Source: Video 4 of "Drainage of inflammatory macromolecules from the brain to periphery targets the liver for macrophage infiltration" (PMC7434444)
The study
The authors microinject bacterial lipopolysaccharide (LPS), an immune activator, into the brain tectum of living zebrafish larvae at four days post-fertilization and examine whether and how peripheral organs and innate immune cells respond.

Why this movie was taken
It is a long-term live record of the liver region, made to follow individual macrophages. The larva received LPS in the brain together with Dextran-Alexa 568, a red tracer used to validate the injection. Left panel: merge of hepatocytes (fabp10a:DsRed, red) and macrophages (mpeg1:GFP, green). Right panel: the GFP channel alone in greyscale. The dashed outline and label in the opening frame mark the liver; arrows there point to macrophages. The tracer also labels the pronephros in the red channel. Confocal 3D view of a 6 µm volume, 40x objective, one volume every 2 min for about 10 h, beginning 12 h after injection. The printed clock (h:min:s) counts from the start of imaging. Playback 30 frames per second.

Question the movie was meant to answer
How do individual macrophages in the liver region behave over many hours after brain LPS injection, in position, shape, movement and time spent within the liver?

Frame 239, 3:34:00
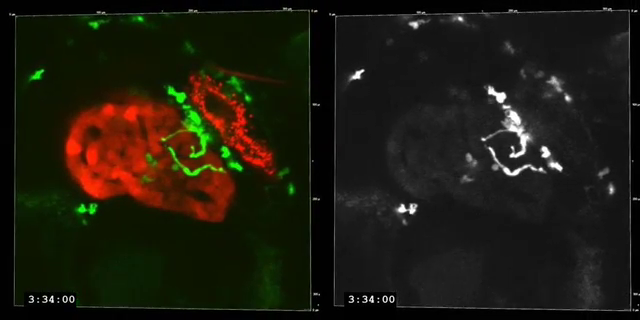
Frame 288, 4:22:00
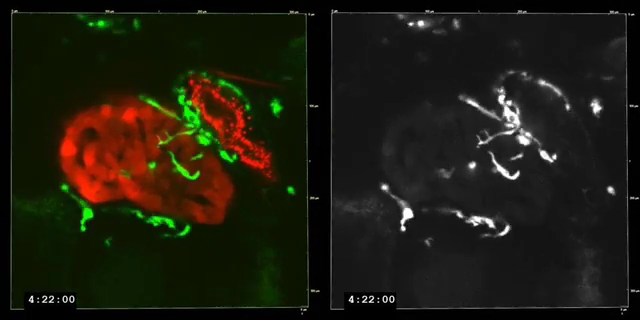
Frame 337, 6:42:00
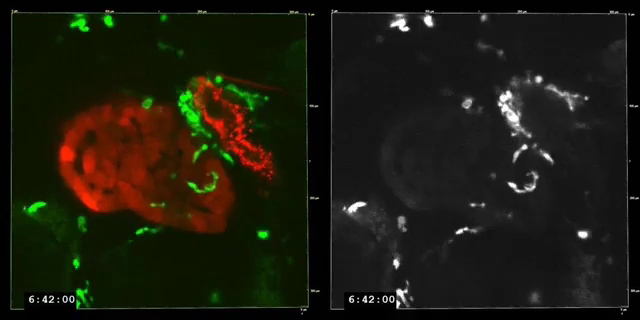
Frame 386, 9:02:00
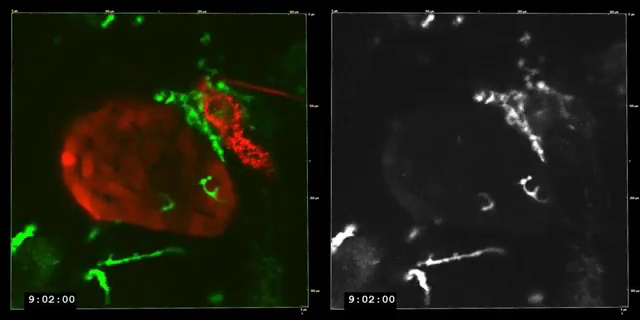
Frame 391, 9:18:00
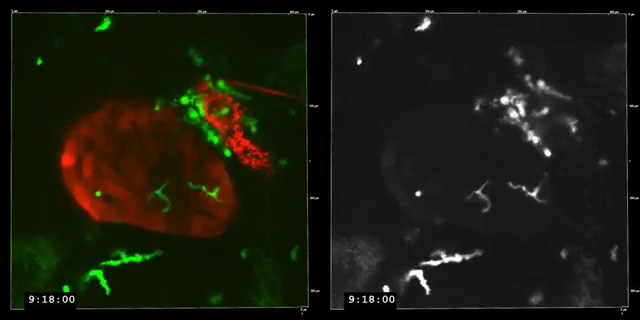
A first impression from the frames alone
A compact dim macrophage brightens, then fills an empty slit as a rod and shifts slowly outward. A dim compact mid-liver cell becomes a bright oval at the inner end of the slit at 5:00. At 5:02 the oval is gone and a rod fills the slit. The rod is still there at 5:34, is only a short body at the outer end by about 6:06, and then fades. The slit was already a gap with no obvious macrophage at 3:34, so the cell seems to use a pre-existing channel and not to make one. The change from slow rounded residence to a jump of about 20 µm in one step, then slow transit, suggests a gated switch such as release from a confined pocket into a sinusoid. The continuity of the cell is inferred.

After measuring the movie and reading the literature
Parked liver macrophage slides into a capillary-like gap
In one fish, an immune cell that had sat still inside the liver seemed to lengthen into a rod, move about 20 micrometres in two minutes into a narrow existing gap, then slide slowly along it; the authors' own track map appears to show this one cell.

Young zebrafish livers have few macrophages of their own, and after LPS is injected into the brain many enter. The question was whether one of them sits in a pocket, is suddenly released into an empty channel and then drifts outward. This is one event in one larva, without a vessel label or full depth, so identity of cell and channel must be inferred.

The sequence is in the pixels. A compact cell stays in mid-liver from 3:34 to 4:44, its brightness rising, falling and rising again, perhaps as it moves in and out of the 6 µm slab. At 4:50 it points a short process along the slit. At 5:00 it is an oval, 25x13 px; two minutes later a 30x9 px rod lies in the slit and the oval is gone, a step of about 20 µm. The rod then creeps about 17 px in 32 min, bends at the outer end, shortens and is undetected by 6:34.

Is it one cell? Probably. The footprints share 37 pixels, and the signal is similar (28.0k, then 22.4k, both partly saturated). Against this, neighbours merge with the cell just before the switch, and the rod later brightens to about 30k and looks beaded, so a second cell may have joined. The authors' track map appears to link the same positions in one red trace, though part of it lies under another track.

The slit is an established gap, visible before and after the cell. Small fluorescent bodies appear near its line at frames 31, 89 and 103 and are gone or displaced at the next, which is how the paper recognises circulating cells. I did not test those bodies against the gap in the same frames. A perfused sinusoid is the simplest reading, not a proven one.

Video 3 has a vessel label. There one of the cells the authors mark as inside a vessel stays compact for hours, stretches, becomes a 32x9 px rod and is gone at the next sampled frame, leaving the vessel visibly empty. The paper prints its round and rod forms. It shows that parking and then lengthening can happen inside a vessel. It differs in that it left at once, while ours crept for an hour. Videos 1 and 2 gave no case in the frames sampled.

The paper's text describes sinusoidal and transient macrophages but not this switch. Reviews describe leukocytes that crawl, arrest and change shape within vessels, including liver sinusoids. The observation stands for one cell. The gate is untested: detachment, crawling and flow would look the same at 2 min intervals.

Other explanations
(1) Two cells, the oval leaving the slab as another enters the slit: ~15%. For: thin slab, frequent one-time-point cells, merging at f298-300, later signal rise and beading. Against: overlapping footprints, similar signal, process pointing at the slit beforehand. Chance test: 31 of 478 central-liver detections had no neighbour in the previous frame, and only 1 of the 31 was larger than 120 px (a merged object); weak, since most large objects are merged at that threshold.
(2) Gated release from an extravascular pocket into the sinusoid: ~7%, a sub-case of one cell. For: long dwell, abrupt step. Against: a passing body at f89 lies ~9 px from the dwell site; the Video 3 cell does much the same in a labelled vessel. Neither excludes it.
(3) Slit is a bile passage or a gap between hepatocytes: ~8%. For: no vessel label; the paper reports vessel-independent macrophages. Against: one-time-point bodies near its line.
(4) Skipped or duplicated frame, display artefact: <2%. Clock advances 2 min across the switch; hold frames are confined to the 3:34-3:36 pause.

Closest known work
Nearest: PMC7434444 (source, opened). Same: this cell apparently plotted; round and rod forms of 1 cell in a labelled vessel; transient class. Left as new: only the description of the fast step followed by the slow slide, in 1 cell.
PMC8485030 (opened, passages): review of patrolling monocytes; slow elongated crawling alternates with fast round 'flights' in vessels, speeds 0-10 µm/min and more. Same: fast and slow phases with shape change. Differs: mostly mouse, and not this parked-then-rod order in liver.
PMC7527534 (opened, passages): review of liver live imaging; iNKT and T cells crawl and arrest in sinusoids. Differs: other cells, mouse.
PMC8962364, PMC8754422 (abstracts only): capillary stalling in brain; different organ.
Nothing describing this exact switch in zebrafish liver appeared in 6 searches, which is not proof of absence.

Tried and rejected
First script failed on a missing module. Steady brightening: rejected, signal rises, falls and rises. Slit made by the cell: rejected, contrast before and after. Slit never used before: doubtful, bodies near its line at f31, f89, f103. Frame skip: rejected by clocks. Chance-replacement count: weak, merged objects. In a check, signal at the lower edge of the slit window in f35-62 and f246-272 is neighbouring cells. Video 3 tracker's pick at f359 is a different object.

